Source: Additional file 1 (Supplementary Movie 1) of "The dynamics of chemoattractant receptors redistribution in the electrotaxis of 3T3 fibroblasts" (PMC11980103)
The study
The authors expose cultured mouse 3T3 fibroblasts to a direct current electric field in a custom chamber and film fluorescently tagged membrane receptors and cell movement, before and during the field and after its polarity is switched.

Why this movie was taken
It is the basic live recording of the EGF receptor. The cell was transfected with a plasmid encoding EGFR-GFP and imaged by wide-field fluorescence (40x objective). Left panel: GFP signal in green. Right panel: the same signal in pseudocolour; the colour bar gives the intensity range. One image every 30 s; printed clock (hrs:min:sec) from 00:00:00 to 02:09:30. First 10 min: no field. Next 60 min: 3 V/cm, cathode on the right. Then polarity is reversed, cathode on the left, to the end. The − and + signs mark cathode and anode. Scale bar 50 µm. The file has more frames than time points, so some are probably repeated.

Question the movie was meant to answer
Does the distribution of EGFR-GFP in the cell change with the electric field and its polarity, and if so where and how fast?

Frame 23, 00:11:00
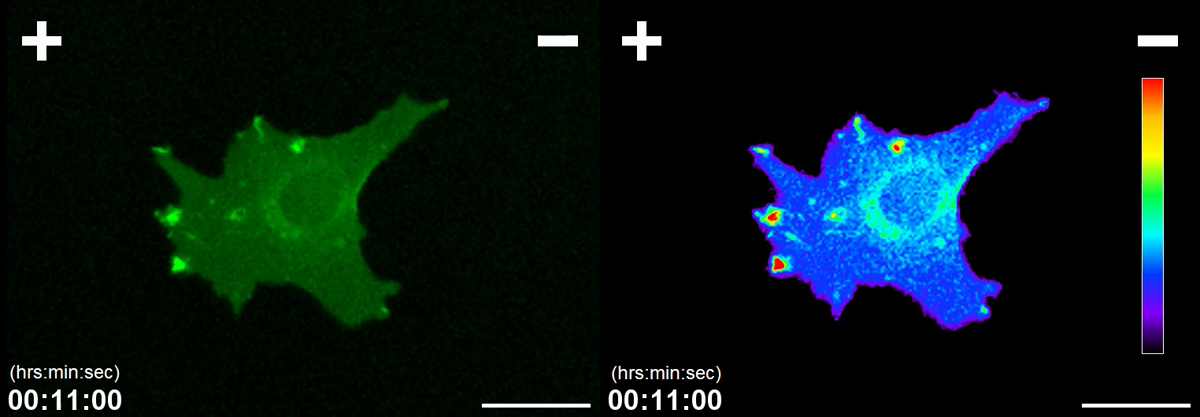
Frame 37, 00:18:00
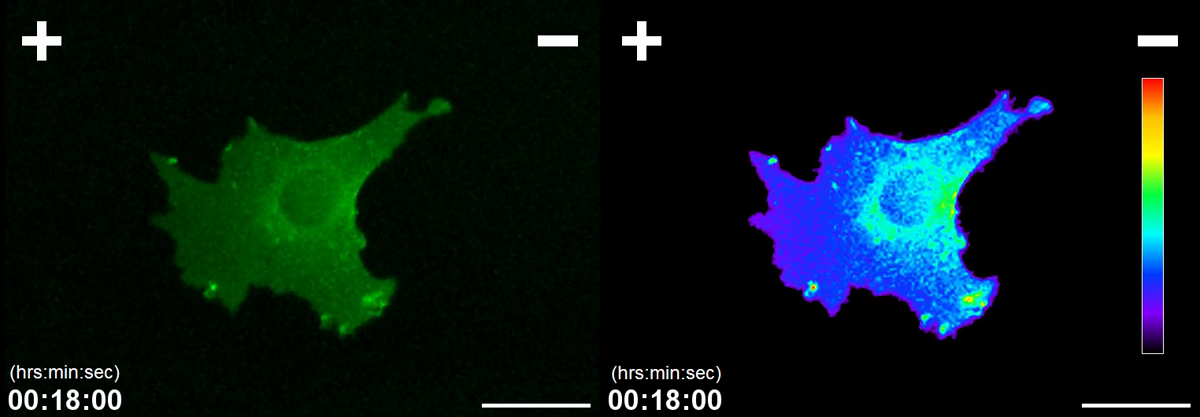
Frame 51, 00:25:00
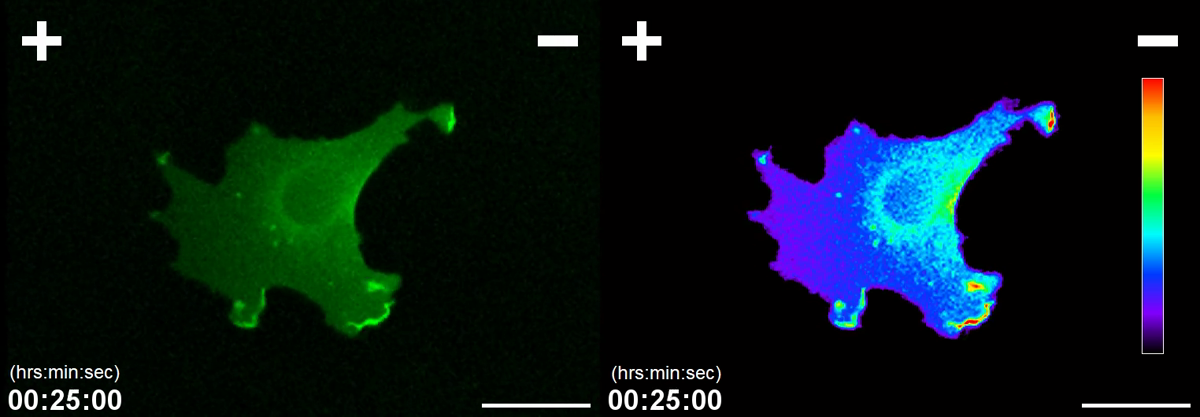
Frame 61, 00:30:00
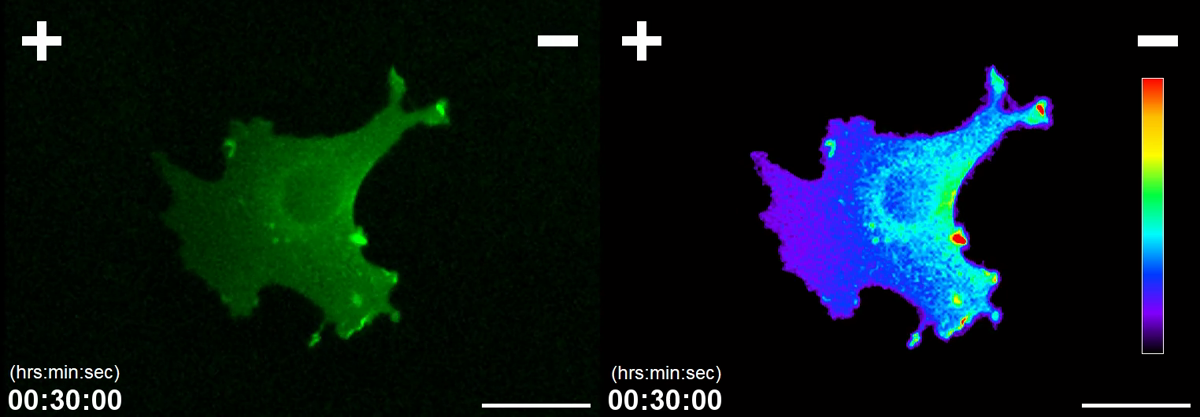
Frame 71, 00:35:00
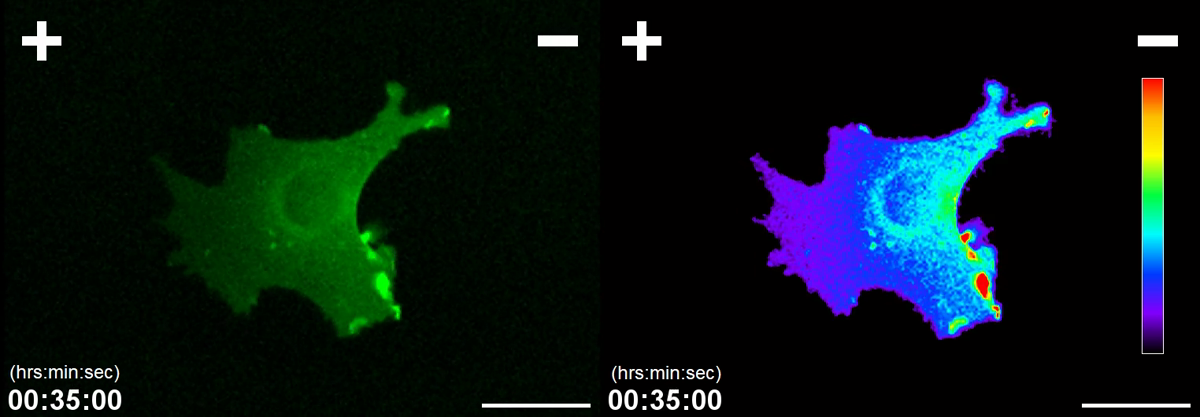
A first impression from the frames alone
Ruffling biases within about 2-3 minutes from an unpolarised state but needs about 14-16 minutes to change sides after reversal. Seen: bright folds move to the cathodal half by 12:00-13:30, when the EGFR-GFP gradient is only just discernible. After reversal nearly all bright folds stay in the old receptor-rich half until about 1:24:00, then several separate sites switch by 1:26:00-1:27:00, as diffuse receptor crosses level. Inference: the edge machinery has a memory that must be erased, and the receptor gradient itself is a candidate store. A fast, purely field-reading signal would predict equal delays. A slow Rac/PI3K or cytoskeletal memory with a similar time constant would look the same.

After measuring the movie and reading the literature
Late edge reversal in one electrically guided fibroblast
In one of three filmed cells the active edge took about 14-15 minutes to change sides after the electric field was reversed, but its quick first response did not last, and the other two cells redirected edge growth within about 3 minutes.

What the claim needs and lacks comes first. It needs several EGFR-GFP cells, varied exposure and signalling reporters; none can be tested here, as the supplied films hold one such cell with one onset and one reversal. Where a part could be tested, most results went against it.

The slow reversal is real in this cell. Scored against the local receptor level, folds stay on the old side and overtake on the new side only at 84.5-85.0 min, about 15 min after reversal, at all thresholds tried. Growth of the outline turns at 83.5-84.0 min.

The fast onset is only half there. Folds turn cathodal 2.5-3 min after onset and edge growth after about 1 min, so an early field effect remains possible. But the cell was not unpolarised: nearly all folds were on the left just before, in a ruffle already collapsing. From about 17-20 to 24 min folds and growth returned to the anodal side, and the bias became steady only at about 52 min. By a lasting criterion onset is no faster than reversal.

The receptor link also fails as stated. Diffuse EGFR-GFP reacts at once and reaches parity at 89-90 min, 3-5 min after the folds have switched. During the anodal bout it already favoured the cathode about 1.6-fold.

In the same edge-growth measure, 2 of 2 other cells turn within about 3 min of reversal. One result points the other way: in movie 3 net growth of the new side passes 10% at 2 min after onset but only after 15 min at reversal. That cell was already growing rightward before the field, so it cannot settle the matter. The paper's mean areas rise at similar times after onset and reversal, and its text puts protrusion ahead of the receptor. A lasting lack of reversal appears with barium.

Slower reversal after longer field exposure is known in Dictyostelium, and strong fronts that resist new input in neutrophils. What is left as new is small: the paper's showcase EGFR-GFP cell switches its edge late, and edge and receptor timing were probably taken from different cells (inference). Seen: a delay in 1 of 3 cells. Untested: memory, its store, and any role of EGFR. My judgement is a genuine single-cell delay, an unsupported asymmetry and an unsupported mechanism.

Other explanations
1. Persistence of an established front (Rac, myosin, adhesion), about 25%. For: right-only folds 52-84 min; Dictyostelium reverse more slowly after longer exposure (PMC7500600); strong HL60 rears resist input (PMC8595366); movie 3 net area lags. Against: movies 2 and 3 turn edge gain within 3 min after similar exposure; no reporter.
2. Receptor gradient holds the old front, about 10%. For: switch near parity (L/R 0.86-0.90); receptor and edge within 3-5 min. Against: folds mostly left at 18-24 min while R/L was about 1.6; the effect precedes crossing; with BaCl2 receptor crosses at about 10 min but area hardly switches; with 1 ng/ml EGF receptor crosses in about 5 min yet area gain is no faster than elsewhere. One cell cannot separate two slow signals.
3. Detection or movie artefact, about 5%. Against: ratio-normalised folds were found on the left at R/L about 3 near 51 min; outlines agree. Caveats: 1.9 px shifts at 70-71.5 min and falling image sharpness after reversal, which is a possible focus change.

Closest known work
Nearest: PMC7500600 (opened): Dictyostelium 'electrical persistence', reversal time constant rising 2.94, 5, 5.64 min over successive reversals; F-actin shift 4.3 min. Same kind: slow switching after established polarity. Different: cell type, population data, no receptor.
PMC11980103 (source, opened): same stimulus and receptor timing; mean edge response to reversal fast, slow only with BaCl2.
PMC8595366 (opened): strongly polarised HL60 rears resist optogenetic receptor input via RhoA/myosin II; no electric field.
PMC8942472 (opened): Dictyostelium waves need 5-10 min to respond and U-turn on reversal.
PMC4603535, PMC11231101: openings only, not opened.
Left as new: one fibroblast with a 14-15 min late edge switch, and the same-cell comparison of edge and receptor timing.

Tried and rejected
A fixed-threshold outline suggested left growth at 70-73 min; it sat too near the dim left signal and was replaced by a locally scaled one. The strictest outline still gives left area 1.05-1.11 at +4 to +12 min. The first movie 2 outline was cropped top and bottom; rerun on a taller window, which still touches the lower edge in about 129 frames and was cut at the left by 150 px, with stable timing at three thresholds. My earlier statements of 12 settings, and of about 5 min for movie 2 at both switches, are corrected here: a check has 12 settings run; I quote the range only where its printed values agree (84.5-85.0 min in all), and movie 2 edge gain turns at about 3 min. Receptor link and memory dose test could not be run: no second EGFR-GFP movie. Searches 25-27, 29-31, 37 found no paper on fold-side delays at onset versus reversal; a limited search.

